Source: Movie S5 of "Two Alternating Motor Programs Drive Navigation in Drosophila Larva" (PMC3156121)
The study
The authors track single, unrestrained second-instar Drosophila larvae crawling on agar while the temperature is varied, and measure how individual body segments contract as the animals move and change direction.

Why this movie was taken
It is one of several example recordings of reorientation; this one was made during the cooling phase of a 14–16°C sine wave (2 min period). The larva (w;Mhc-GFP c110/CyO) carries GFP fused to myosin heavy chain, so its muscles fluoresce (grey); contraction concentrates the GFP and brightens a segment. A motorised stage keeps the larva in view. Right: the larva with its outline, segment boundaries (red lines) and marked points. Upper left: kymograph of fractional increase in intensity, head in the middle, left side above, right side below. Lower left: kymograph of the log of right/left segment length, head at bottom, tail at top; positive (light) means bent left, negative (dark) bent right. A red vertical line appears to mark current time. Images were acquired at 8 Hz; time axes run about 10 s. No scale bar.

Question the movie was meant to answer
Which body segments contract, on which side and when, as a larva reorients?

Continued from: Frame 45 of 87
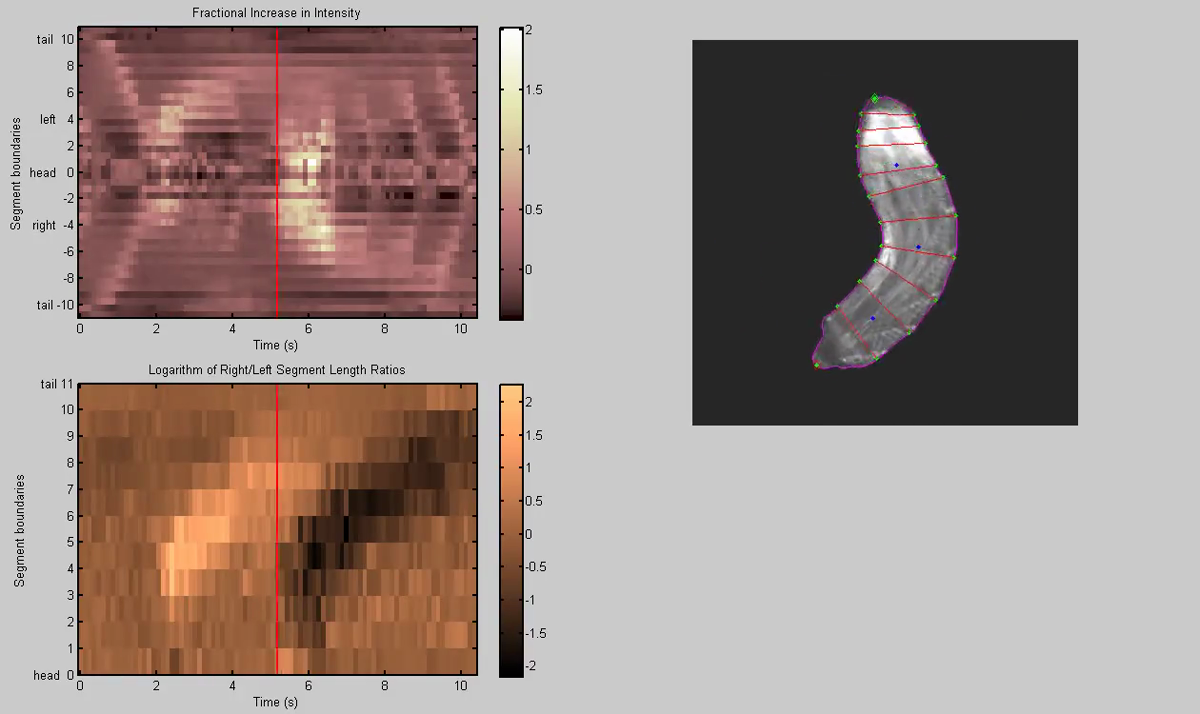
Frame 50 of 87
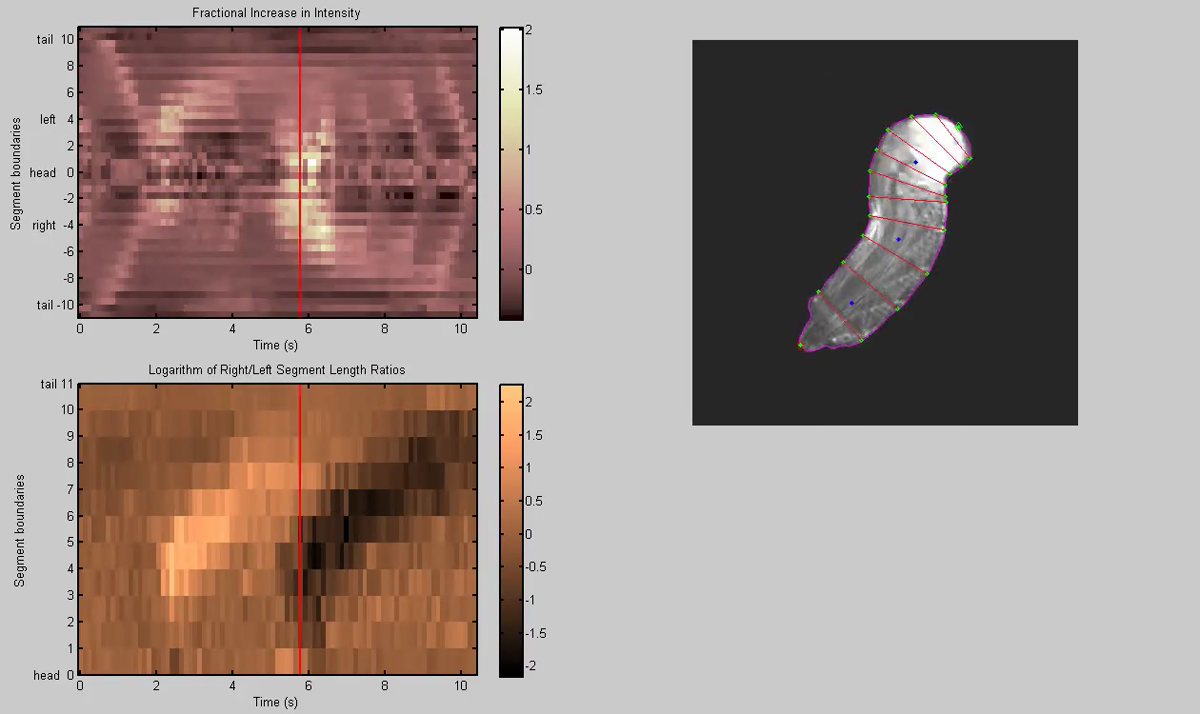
The larva turns its second front contraction into a rightward head swing, deepening the right bias it showed from the start. Over about 0.6 s, segments 1–4 stay shortened and very bright with myosin-GFP across their width. The right edges of about segments 3–5 draw together, forming a crease behind the blunt head, while the left edges stay farther apart. Length ratios turn negative there, and the intensity rise reaches farther back on the right than on the left. The swing is gradual at first and fastest in the last quarter second.

This broadly mirrors the leftward swing: both sides of the front are contracted while one side shortens more. The timing differs, since here symmetric shortening does not clearly come first, so bilateral and one-sided drive probably can start together. Left muscle probably yields around the bend, although signal in the head is too saturated to show whether it has relaxed.

The left bend around segments 6–8 persists, giving an S shape. No paired wave leaves the tail, so the front reverses direction while peristalsis remains paused.

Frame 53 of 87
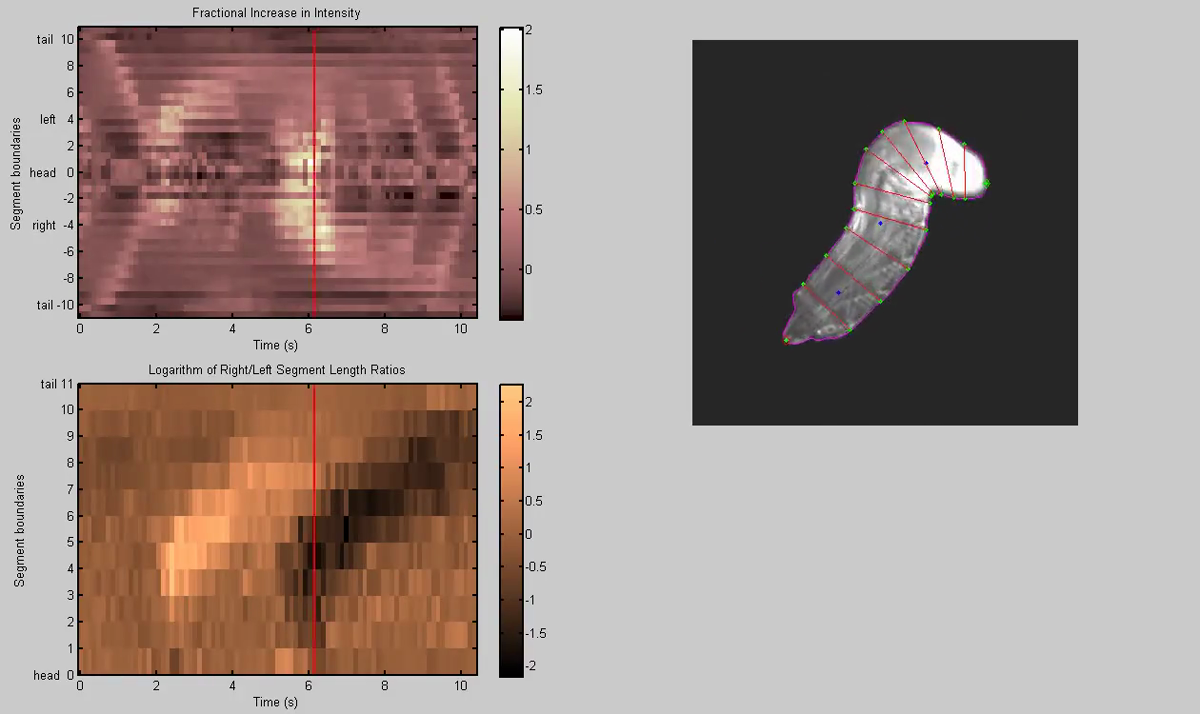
The larva deepens its right turn into a fold of roughly 90°, as the muscles on the two sides of the bend now behave differently. Over about 0.4 s, the right edges of segments 3–6 crowd into the crease while their left edges fan apart, and length ratios become strongly negative as far back as segment 5. Myosin-GFP stays bright along the inner right side but fades on the stretched left. This supports my guess that left muscle yields, probably because its motor drive falls while right drive persists. The head swings quickest in the first eighth of a second, then more slowly as the crease closes.

Unlike in the first swing, the foremost segments stay intensely bright on both sides. Bilateral contraction probably continues there, although overlapping or tilted head tissue could add signal. The trunk and tail barely change, and the residual left bend around segments 7–8 persists, so the turn remains anterior.

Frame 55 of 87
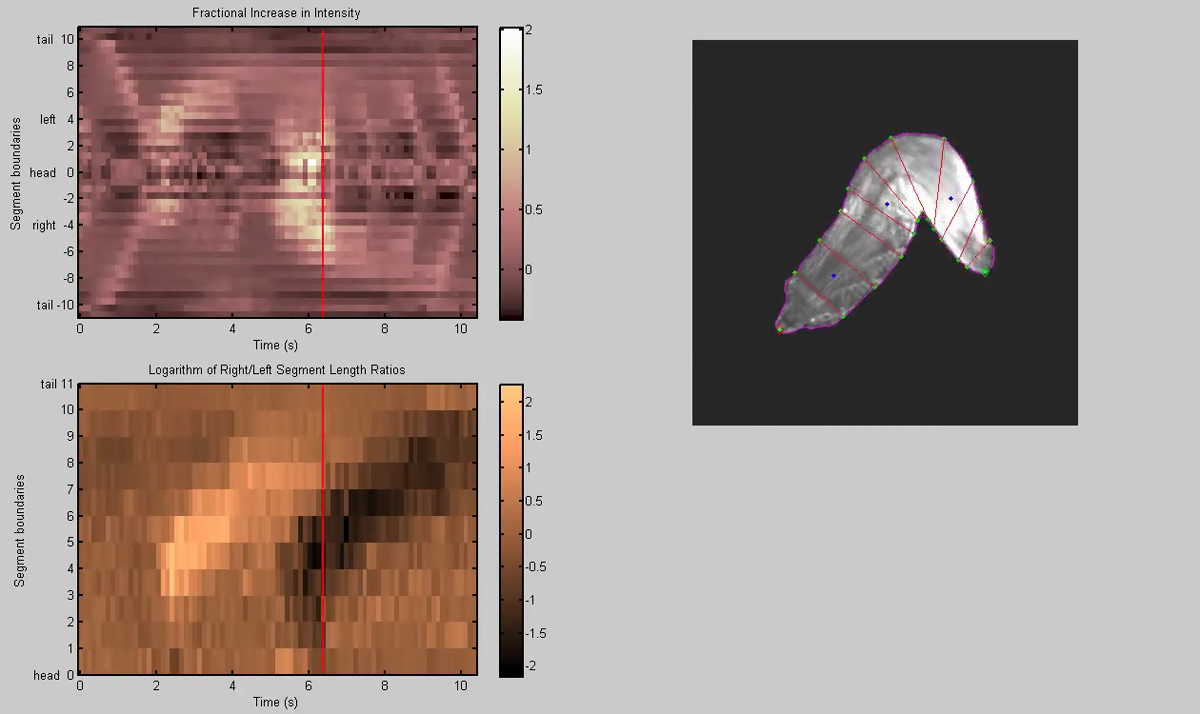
The larva releases its front contraction and thrusts its head out along the new heading while the right-hand fold keeps closing. Little changes in the first eighth of a second beyond slight head rotation and dimming at the tip. In the next, the front segments lengthen and narrow and the head swings on, taking the fold past 90°. Internal fluid, pressurised by muscle still contracted behind, probably helps push the slackening wall outward.

Myosin-GFP fades clearly only at the head tip; the segments just behind stay bright, so relaxation is probably starting at the front and remains incomplete. The dimming with lengthening favours real bilateral contraction over tissue overlap as the source of the earlier head signal. Right edges stay crowded around segments 4–6 beside bright inner muscle, while the left side is stretched and dimmer.

This repeats the extension after the left swing, but faster. The old left bend behind also flattens, without a tail wave.

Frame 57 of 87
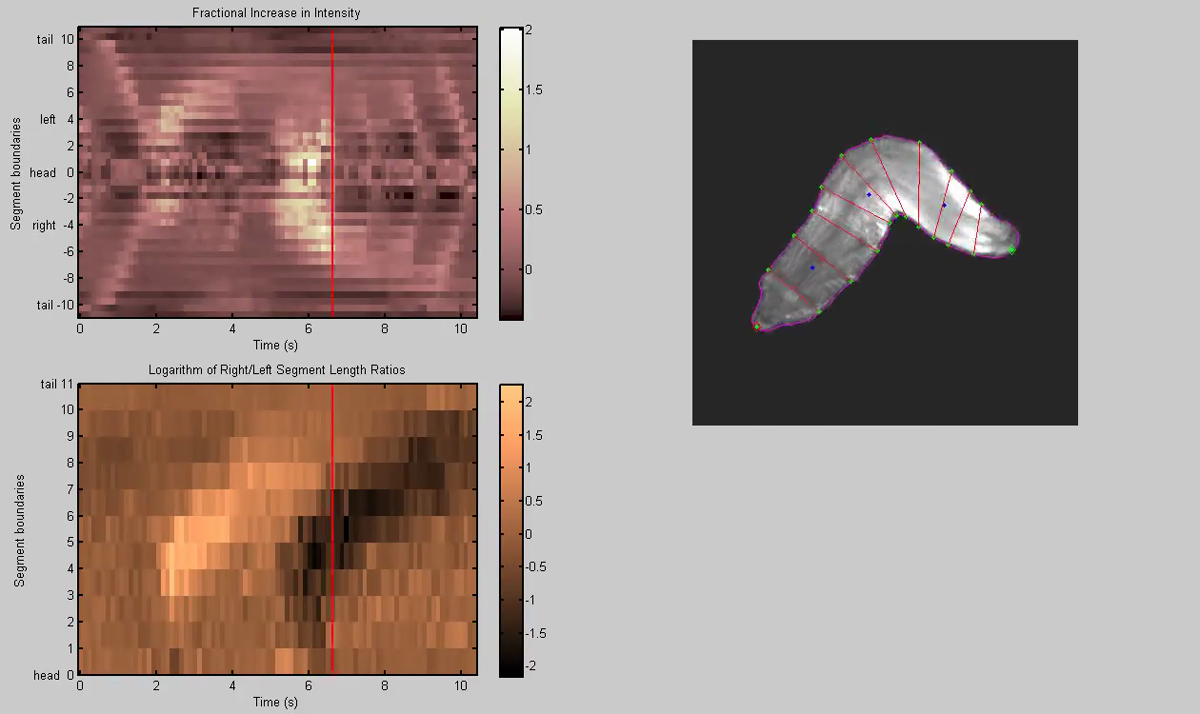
The larva carries its relaxation backward through the front and partly reopens the fold, so the head reaches out while swinging about 30° back to the left. In a quarter of a second, the head segment lengthens, the crease opens from an acute angle to about a right angle, and myosin-GFP dims from the head tip into the tissue around the bend. Just behind the head, the right edges lengthen while the stretched left edges shorten, so the sides even out rather than both extending. Segments 1–3 are still bright, especially along their sides, so relaxation is incomplete.

Right edges separate at segments 3–4, where length ratios weaken, but stay pinched at about segments 5–6 beside bright inner muscle. The strongest bend is therefore starting to move back, as it did when the front relaxed after the left swing. Right motor drive probably persists there while anterior drive falls; part of the reopening may be elastic recoil of the stretched left wall.

The trunk and tail hold their posture, and no forward wave appears, so this first rearward shift accompanies relaxation of the front, not crawling.

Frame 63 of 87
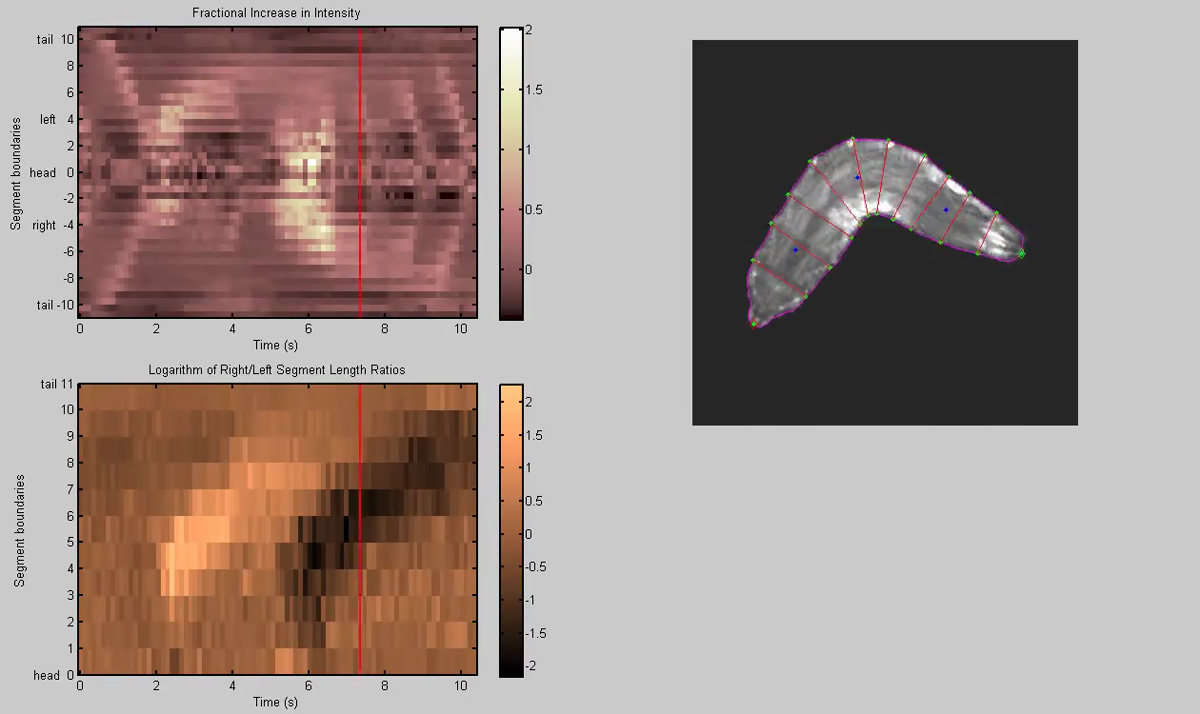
The larva finishes relaxing its front while holding a right-sided contraction in the mid-body, so the sharp fold opens into a smooth arc with the head extended along the new heading. Myosin-GFP falls across the front within the first eighth of a second, leaving a left-side patch and streaks near the head that are probably dense muscle. The right edges of the front then lengthen more gradually over about 0.6 s, while the left edges, already long, change little. Because brightness falls much faster than length recovers, some of the earlier glare may have come from thickened or tilted tissue, which weakens my use of it as proof of bilateral contraction.

Right edges stay crowded beside bright inner muscle around segments 5–7, while the left side is stretched and dim. Negative ratios now reach about segment 7 as segments 3–4 straighten, so right motor drive probably persists farther back. The tail region gradually loses the last of its left curve and comes into line with the rear trunk, with no paired wave passing through it.

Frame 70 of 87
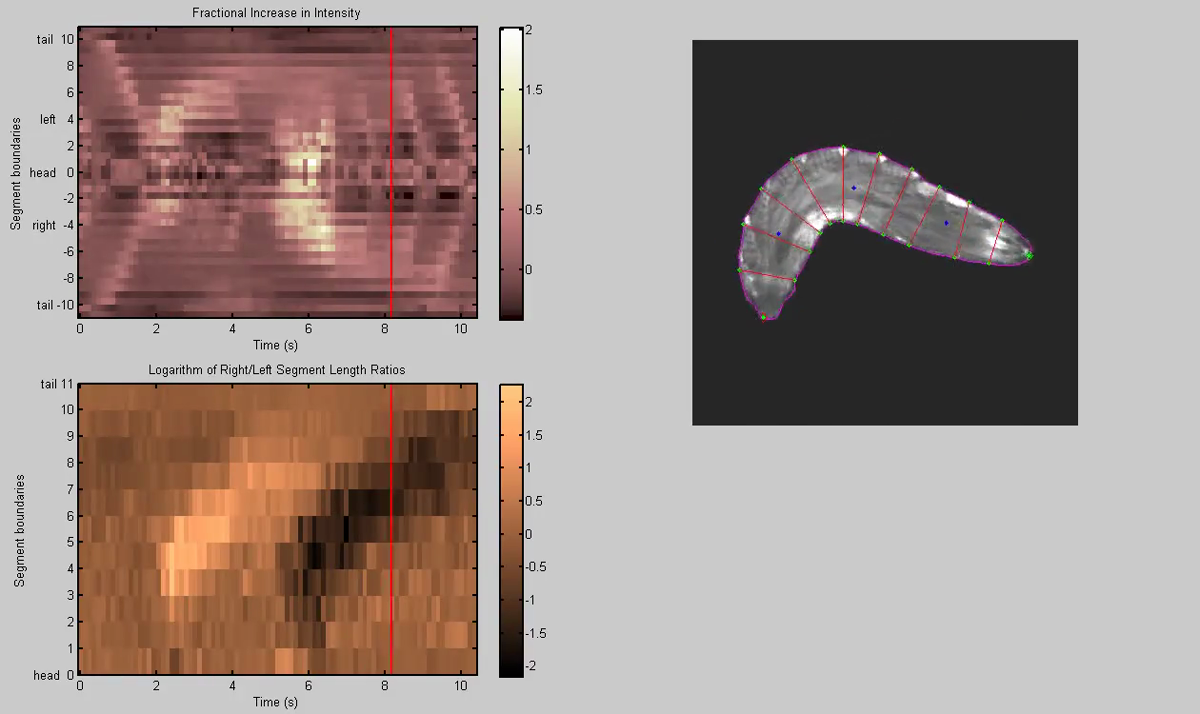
The larva keeps its new heading and sends a weak forward contraction through its front, while its right bend moves back into the rear trunk. At about 7.4 s, segments 3–4 shorten and brighten slightly on both sides, more clearly on the left; the change reaches segment 1 by about 7.7 s and then fades as the front lengthens again. It begins just ahead of the bend and leaves no trace at the tail, so it is probably another partial forward wave like the faint one before the second swing.

The right-side myosin-GFP at segments 4–5 falls in one step as this wave passes, and the bend then shifts: negative ratios weaken at segments 4–5 and strengthen at segments 7–8. The tail curves to the right, turning fastest at the start of the wave and then more slowly. Right motor drive probably ends in the segments that the wave recruits and persists farther back, so the bend and the wave share the body between them. Passive tension from the lengthening front may also bend part of the rear. This favours crawling as one cause of the rearward shift, even before any wave runs the full length of the body.

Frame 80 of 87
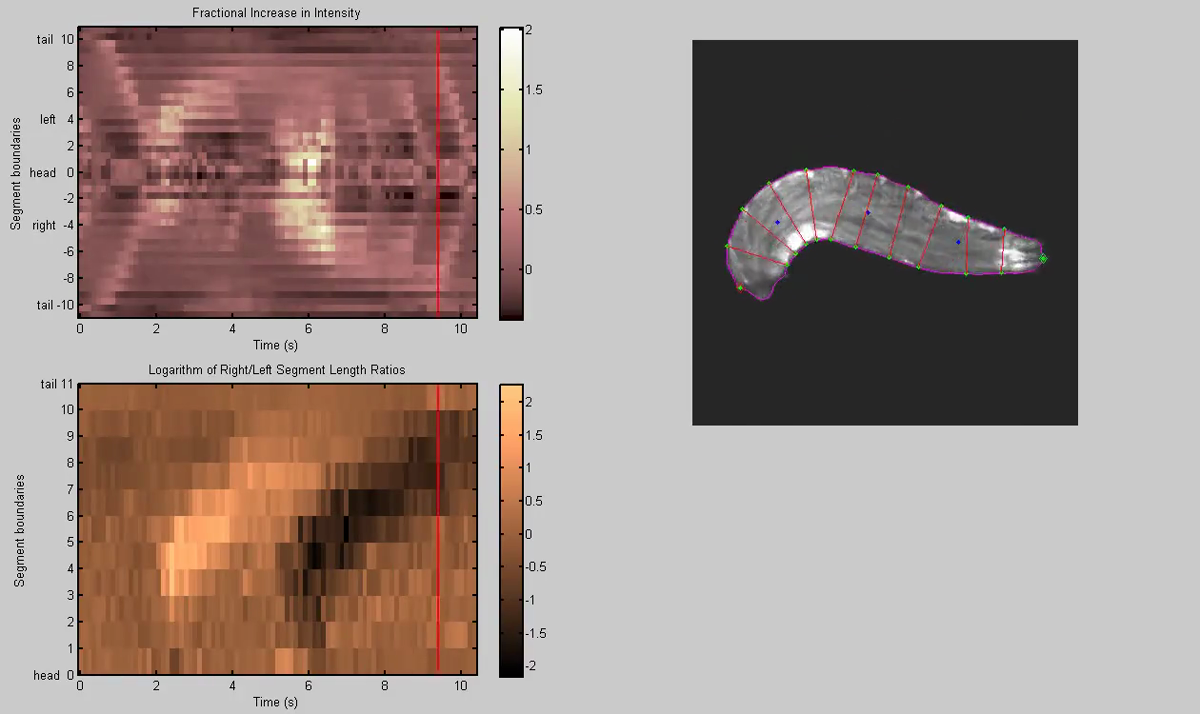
The larva crawls more strongly, sending a clear contraction wave through the front half of its still-bent body. The wave begins around segments 5–6, just ahead of the bend, at about 8.4–8.6 s. Boundaries crowd on both sides there, then closer to the head, and myosin-GFP brightens successively forward along both walls, reaching segments 1–2 by about 9.0 s while the segments behind lengthen and dim. The front then extends on the new heading. Paired motor output therefore passes forward without triggering another head swing. No band runs up from the tail beforehand; in isolated larval nervous systems, waves persist even when the segments that normally start them are removed [PMC4637366], so a mid-body start is plausible.

As this wave leaves, right-side signal at segments 5–6 falls abruptly, but segments 7–8 stay short and brighten further. The bend thus steps back again when a wave passes ahead of it, probably because right-sided drive gives way to sequential drive from front to rear. At about 9.1 s the terminal segment shortens and the tail is drawn toward the bend. By 9.4 s the rear trunk is brightening on both sides, more on the right, probably as the next wave begins farther back.

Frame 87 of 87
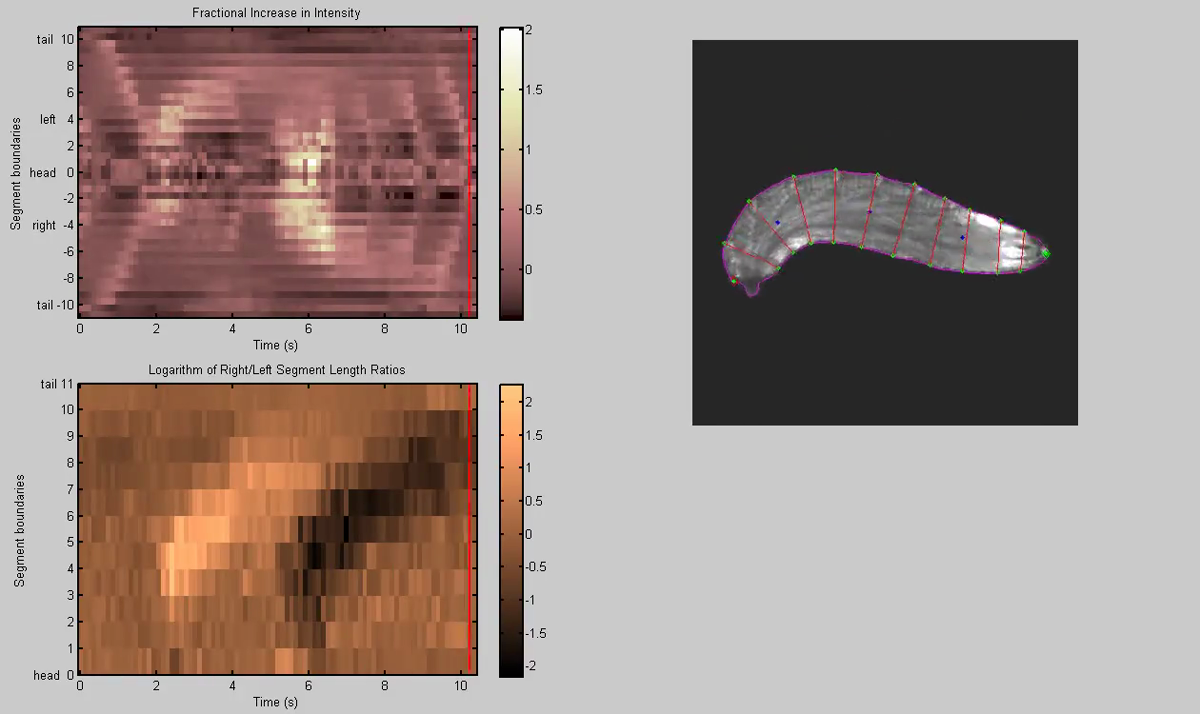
The larva sends another wave forward through its bent body, now from farther back, so sustained crawling has resumed on the new heading. The contraction starts in the rear trunk around segments 7–8 and crosses the middle segments by about 9.8 s. It crowds segments 1–3 by about 10.2 s, roughly 1.1 s after the previous wave reached the front. Myosin-GFP moves forward most clearly along the left wall, becoming clearly bright on both sides only near the head, although the intensity plot shows faint bands on both sides. No new head swing follows, probably because left and right motor drive is now balanced in the front.

Behind the wave, right edges around segments 7–8 separate and inner-side brightness shrinks toward the tail, as negative length ratios shift to about segments 8–10. Right-sided tone is probably releasing while crawling carries the rear through the turn. This repeats the link between each forward wave and a rearward step of the bend, and supports crawling as a cause of these later shifts.

This also settles the opening image: its bright front is largely an arriving wave, not just dense muscle.

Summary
The larva moves by contracting body-wall muscle against a soft, fluid-filled body; myosin-GFP brightens where muscle shortens. It first crawls straight, sending a paired wave from tail to head (about 0.4–1.6 s). It then holds its front segments contracted (1.6–1.9 s), and a left bias folds segments 3–5 (2.1–2.5 s). The front relaxes and extends from about 2.5 s, and the strongest bend shifts to segments 5–6. At about 4.0–4.2 s a weak contraction runs forward through the segments ahead of the bend, and in the same moment the bend steps back to segments 6–8 and the tail swings left.

At about 5.1 s, segments 1–4 contract again on both sides, more strongly on the right. Right shortening then folds segments 3–6 past 90° by about 6.4 s. The front relaxes and extends along the new heading by about 7.3 s. Forward waves then run through the front, starting around segment 4 (7.4–7.7 s), segments 5–6 (8.4–9.0 s) and segments 7–8 (9.4–10.2 s), while the right bend steps back toward the tail, leaving a net right turn. Motor drive and fluid pressure are inferred throughout. The first two frames are a held end image.

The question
Partly answered, though clearly for this one larva. In the first swing, segments 1–4 shorten equally on both sides (frame 18) before segments 3–5 shorten on the left at 2.1–2.5 s (frame 22). In the second, both sides brighten, but the right edges shorten about twice as much from the start (frame 45); segments 3–6 then fold on the right until 6.4 s (frames 50–55). Each bend later moves back to segments 7–9 or beyond (frames 26–37 and 57–87), partly as the front relaxes and partly in steps that coincide with forward waves. Those waves involve both sides (frames 11, 80 and 87).

Length ratios show bending clearly, but cannot separate active shortening from passive folding. Intensity supports active contraction in front, is weak in the rear, and is affected by saturation and tissue thickness. One episode cannot show that cooling caused the turn.

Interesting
1. Both swings use bilateral front contraction plus a one-sided bias, but only the first shows the bilateral part alone beforehand. Stopping and choosing a side could be separate motor commands that sometimes coincide. Low to moderate confidence, with two swings in one animal. Calcium imaging of left and right anterior motor neurons, across many turns, would test the order.

2. After each swing, forward waves start just ahead of the bend rather than at the tail, and their starting point moves back as the bend does. One-sided drive in a bent segment may block the paired wave until it ends. Moderately sure for the two clear later waves, less for the faint ones at 4.0 and 7.4 s. The authors' large rightward sweep (Movie S4) also shows short outer-side bands beginning beside the bend. The first part of each shift comes before any wave, so relaxation or passive tension must contribute. Silencing motor neurons in segments 6–9 optogenetically after the head swing would separate these: a passive bend should still move back.

3. The left swing is weaker and abandoned; the right swing brightens more, folds further and is followed by sustained crawling. Contraction strength might reflect commitment to a heading, or simply vary between swings. Low confidence. Comparing accepted and rejected swings across larvae, during cooling, warming and constant temperature, would test it.

